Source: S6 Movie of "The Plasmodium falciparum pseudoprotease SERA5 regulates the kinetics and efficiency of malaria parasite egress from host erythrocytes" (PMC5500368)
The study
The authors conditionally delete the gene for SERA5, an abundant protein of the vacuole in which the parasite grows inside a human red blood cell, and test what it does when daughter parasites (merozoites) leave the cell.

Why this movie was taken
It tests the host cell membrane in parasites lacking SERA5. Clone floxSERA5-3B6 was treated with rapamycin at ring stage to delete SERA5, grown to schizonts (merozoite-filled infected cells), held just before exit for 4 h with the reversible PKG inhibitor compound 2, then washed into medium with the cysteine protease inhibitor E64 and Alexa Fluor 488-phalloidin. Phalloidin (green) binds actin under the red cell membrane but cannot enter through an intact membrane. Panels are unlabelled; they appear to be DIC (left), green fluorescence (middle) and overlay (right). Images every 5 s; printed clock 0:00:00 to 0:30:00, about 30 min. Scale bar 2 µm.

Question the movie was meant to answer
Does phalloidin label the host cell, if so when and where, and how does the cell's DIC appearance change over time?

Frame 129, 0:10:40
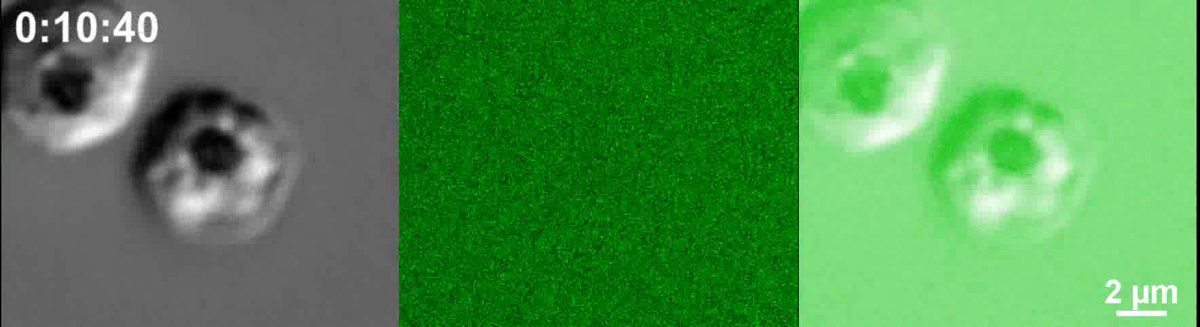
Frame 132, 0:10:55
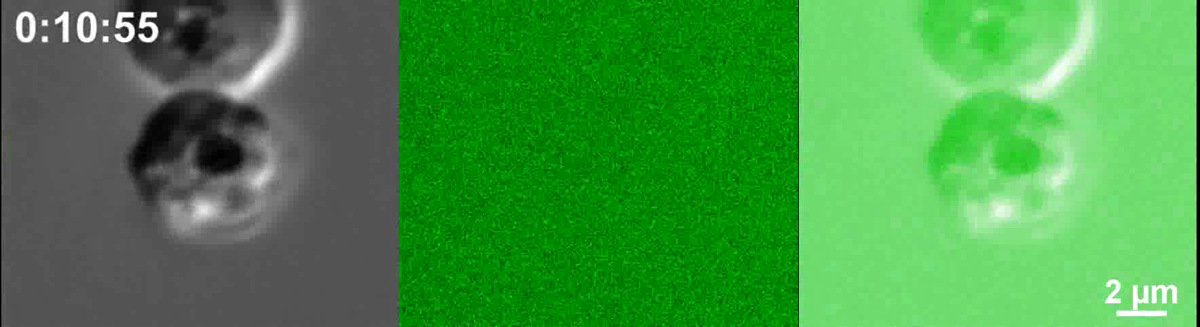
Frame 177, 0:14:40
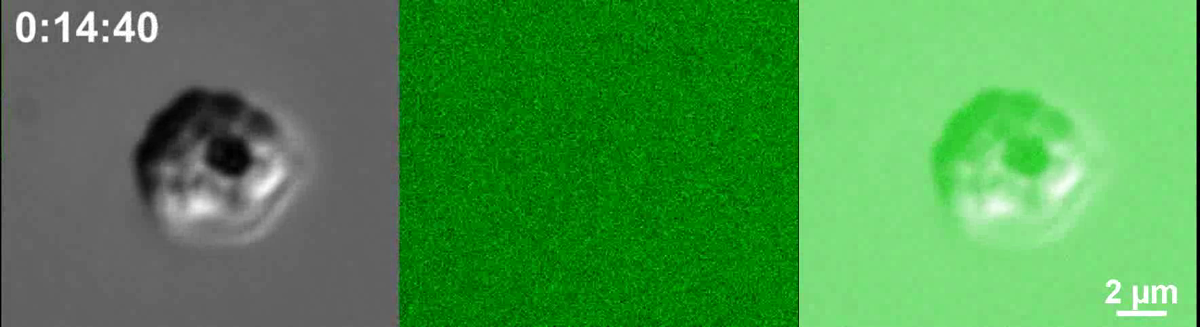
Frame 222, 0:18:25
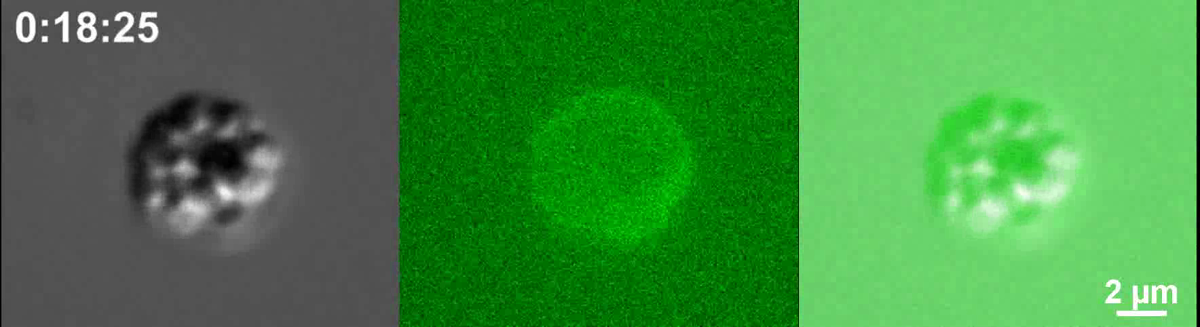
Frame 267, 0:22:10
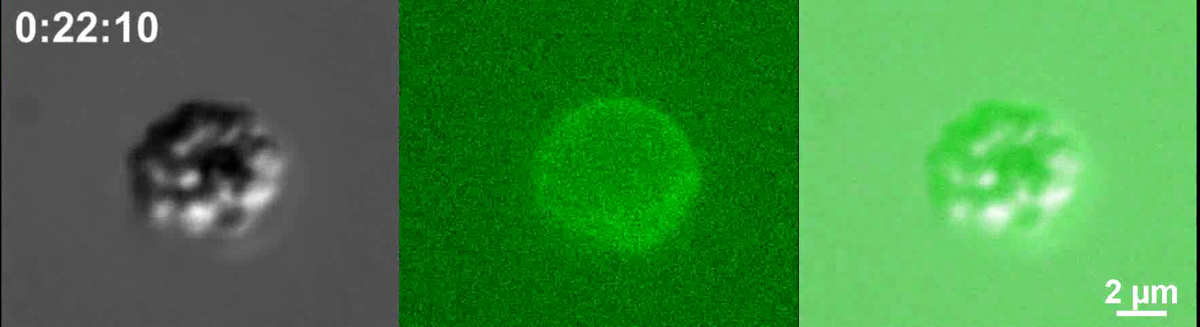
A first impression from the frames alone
Merozoites stand out and host actin becomes accessible almost together, then phalloidin labels slowly. Seen: the schizont is angular and phalloidin-free to 0:15:45. Its margin is rounded at 0:15:50, merozoites are distinct by 0:16:00-0:16:05, and phalloidin is first detectable at about 0:16:00, then builds for two to three minutes. Known: vacuole rupture and host membrane poration are described as separate, ordered steps. Inference: in this presumed SERA5-null cell the two barriers fail within seconds of each other, and slow dye entry or slow binding follows. If controls show a longer gap, SERA5 could help space the steps; this movie cannot show that.

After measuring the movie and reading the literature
Two parasite enclosures fail together: already reported
In the one malaria-infected red cell followed here, the inner compartment appears to break and the outer membrane begins to leak within about 20 seconds of each other, and dye labelling then builds over minutes; the source paper already reports the coincidence.

Malaria parasites in a red cell are enclosed twice, by a vacuole membrane and by the host membrane. The first reader proposed that in this SERA5-deleted schizont the two fail almost together and that phalloidin then labels host actin slowly. 

Three tests that the wider claim needs cannot be run here: a vacuole marker, a control filmed with phalloidin, and a separation of dye entry from dye binding. The only other movie opened, S1, is DIC without phalloidin. Everything below is one cell. 

In that cell the observation holds. Green contrast is flat, then passes four standard deviations above baseline at frame 193 (16:00); discs off the cell do not rise. The DIC outline rounds at 15:50, and fine texture, a proxy for visible merozoites, makes most of its step between 15:55 and 16:05. Extrapolated phalloidin onset depends on the curve assumed, from 15:42 to 15:59. The events thus fall within about 20 s, and their order cannot be read. Labelling then rises with a time constant of about 80-150 s. 

Some measurements limit this. Intensities are display-scaled. A 19% contrast jump near 23:40, probably refocusing, makes the final level unreliable. Rim fits often favour a slightly accelerating start, which simple binding to freely accessible actin would not predict, although core fits do not. 

Vacuole rupture and host poration are inferred from accepted signs, not seen directly. Slow binding of dilute phalloidin is a likely cause of the slow rise, but slow entry through pores is not excluded, and a search gave no binding-rate paper. This movie gives no evidence that SERA5 spaces the steps. The authors report coincidence as invariable, with similar labelling in controls, and draw rupture and poration as one step in wild type and mutant. 

The finding is in the source paper: the legend of this movie gives labelling at about 16.0 min, always coincident with vacuole rupture. PMC8167364 later describes host poration upon vacuole rupture in other conditions. One loose end is that mean labelling times exceed mean DIC rupture times by 7-10 min (Fig 5B, S4 Fig). Those are different samples with different histogram ranges, so they neither measure nor refute the per-cell coincidence, but the difference is unexplained. 

What remains unplotted in the parts I read is a single-cell labelling curve, from one cell with scaled intensities. The finding is sound, already reported and scores low.

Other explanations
The first two concern order within the coincidence and do not compete with it. 
1. Rupture first, poration seconds later (about 35%). For: rounding and 3-5 SD texture change at 15:45-15:50 precede detectable green at 16:00. Against: dim early label delays detection; several fits put onset as early as 15:42-15:50. 
2. Poration first, with haemoglobin loss causing the DIC change (about 20%). For: fitted onset precedes the largest texture step (15:55-16:00). Against: rounding is as early, and onset is model-dependent. 
3. Slow rise from small or growing pores rather than slow binding (about 35%). For: some fits, mainly rim, favour a slightly accelerating start (exponent 1.3-2.0, residual reduced by up to 17%). Against: core fits sit near exponent 1. Not separable. 
4. SERA5 normally spaces the steps (about 3%). Against: authors report coincidence always, control labelling similar, one step drawn for both genotypes. Not tested here. 
5. Display scaling, drift or focus causes the onset: rejected for the onset (off-cell discs do not rise), but refocusing probably affects the level after about 23:30.

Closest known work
Nearest is the source paper, PMC5500368 (opened): same movie, time and conclusion. Left as new: only a rough labelling time constant in 1 cell. 
PMC8167364 (opened, passages): states that upon vacuole rupture, just before host rupture, the membrane abruptly becomes porated to phalloidin; MSA180 mutant and E64-d, with an EXP2 vacuole marker in stills; no interval in the passages read. 
PMC10325081 (opened, passages): phalloidin poration under E64 in LCAT mutant and control, slightly slower in the mutant. 
PMC5612957 (opened, passages): phalloidin labels 95.6% of heparin-trapped clusters; FITC-heparin fills all inspected E-64 clusters; no per-cell rupture interval in passages read. 
PMC3564835 (opened, passages): host membrane poration seconds before egress, by calcium entry. 
PMC13183284 (opened, passages): live vacuole marker, vacuole then host rupture; no phalloidin found. 
PMC5380091: not available.

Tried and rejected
Display gain as cause of onset: three normalisations give the same onset within 8 s for one model. Choice of model: widens onset to 15:42-15:59, so my earlier 'within about ten seconds' was narrowed to about 20 s. Off-cell discs: no rise. Rim before core: one frame, not interpretable. S1 as control: no phalloidin. Late plateau: affected by a jump near 23:40, not used.

